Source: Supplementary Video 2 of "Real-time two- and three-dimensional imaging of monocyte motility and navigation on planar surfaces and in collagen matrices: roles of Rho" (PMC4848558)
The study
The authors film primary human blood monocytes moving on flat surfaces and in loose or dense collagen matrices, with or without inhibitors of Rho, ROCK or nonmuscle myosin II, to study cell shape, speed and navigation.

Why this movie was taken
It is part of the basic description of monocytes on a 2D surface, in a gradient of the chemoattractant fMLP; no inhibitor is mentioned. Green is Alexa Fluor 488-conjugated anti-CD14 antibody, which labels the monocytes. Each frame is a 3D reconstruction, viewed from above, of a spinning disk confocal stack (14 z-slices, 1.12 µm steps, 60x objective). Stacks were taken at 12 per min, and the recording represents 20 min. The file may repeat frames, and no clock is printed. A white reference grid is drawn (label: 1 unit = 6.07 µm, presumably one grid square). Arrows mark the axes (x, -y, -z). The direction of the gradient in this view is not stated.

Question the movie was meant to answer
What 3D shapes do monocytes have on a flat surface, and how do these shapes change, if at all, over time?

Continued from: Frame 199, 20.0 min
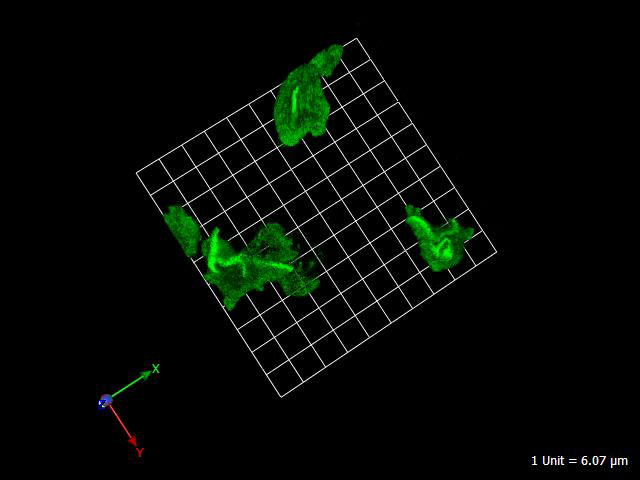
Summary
Monocytes crawl by protruding in one region while retracting in another, probably through Rac- and Arp2/3-driven actin assembly and Rho–ROCK–myosin II contraction, though the film labels only CD14-bearing membrane. At 0.0 min the cells are already spread. From 3.8 to 4.3 min the lower neighbour reverses, pushing toward the border cell. The upper neighbour chooses a front at 6.6 min and abandons it by 7.1. The pale cell polarizes by 7.9 min and releases its tail by 9.6. It then broadens and abruptly narrows around a long crest (10.5–11.5), respreads sideways (12.6), drives the same end forward again (13.9), and moves fast and smooth at 18.3–19.2. Meanwhile the entering monocyte builds a broad, thin lamella.

Short-term directions vary, but the pale cell ends about 55 µm from its start, close to 3 µm per minute if the recording lasts 20 min, and the central and upper cells travel toward the same general side. That fits chemotaxis better than my early notes suggested, although the gradient direction is not given. The lower neighbour wanders and ends within several micrometres of its start, arguing against bulk drift.

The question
The movie answers partly. Monocytes on this surface have no single or stable form: they appear as smooth sheets (0.0 min), lobed or two-pointed cells (4.3, 15.4), elongated cells with a rear or flank crest (7.9, 9.6, 11.5), and cells with branched folds beside thin lamellae (20.0). The CD14-bright crests are probably thin membrane sheets or folds standing up from the cell and seen edge-on. In a companion recording from this study, a broad sheet that narrows to a bright line from above is, in an oblique view, a tall standing sheet that later lies flat again. Sheets and crests here often form, move and vanish within about a minute, though some last longer; neutrophil-like cells make free-standing sheets that live about 60 s, mostly without touching the coverslip (PMC5614560). The change over time is clear, seen best at 7.4–7.9, 10.5–12.6 and 16.0–19.2 min, but distinct views come only about every 16 s, so faster steps are lost. Heights are not shown, outlines need not be contact areas, and bright signal could also reflect antibody clustering.

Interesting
First, crests often form as a cell narrows and fade as it spreads (pale cell, 10.5–12.6 and 17.8–19.2 min; lower neighbour, 14.4–15.4). After 7 min the pale cell's crest tends to be larger when its outline is smaller, though the match is loose and the 15.4 min cell kept its fold while spreading. The simplest reading is that the same sheets swing between flat and upright; alternatively, folds store membrane for the next protrusion. I am moderately confident of the first. Following surface area and height in faster stacks with a second membrane dye, plus tension measurements, would separate them.

Second, the pale cell closes a fold into a loop around a dark hollow, which becomes a bright patch (16.0–16.7 min). This may be a cup-like ruffle taking up fluid by macropinocytosis; in other cells, most macropinosomes form where adjacent ruffles collide (PMC8355319). Confidence is low, since contraction could purse the surface. Fluorescent dextran with live F-actin and myosin II reporters would distinguish these.

Third, cells sharing the field differ greatly in persistence: the pale cell travels far while the lower neighbour does not. Monocyte subset, local contacts or receptor state could explain this. The difference is clear, its cause unknown. Tracking many cells with and without a known fMLP gradient, with CD16 staining, would test it.

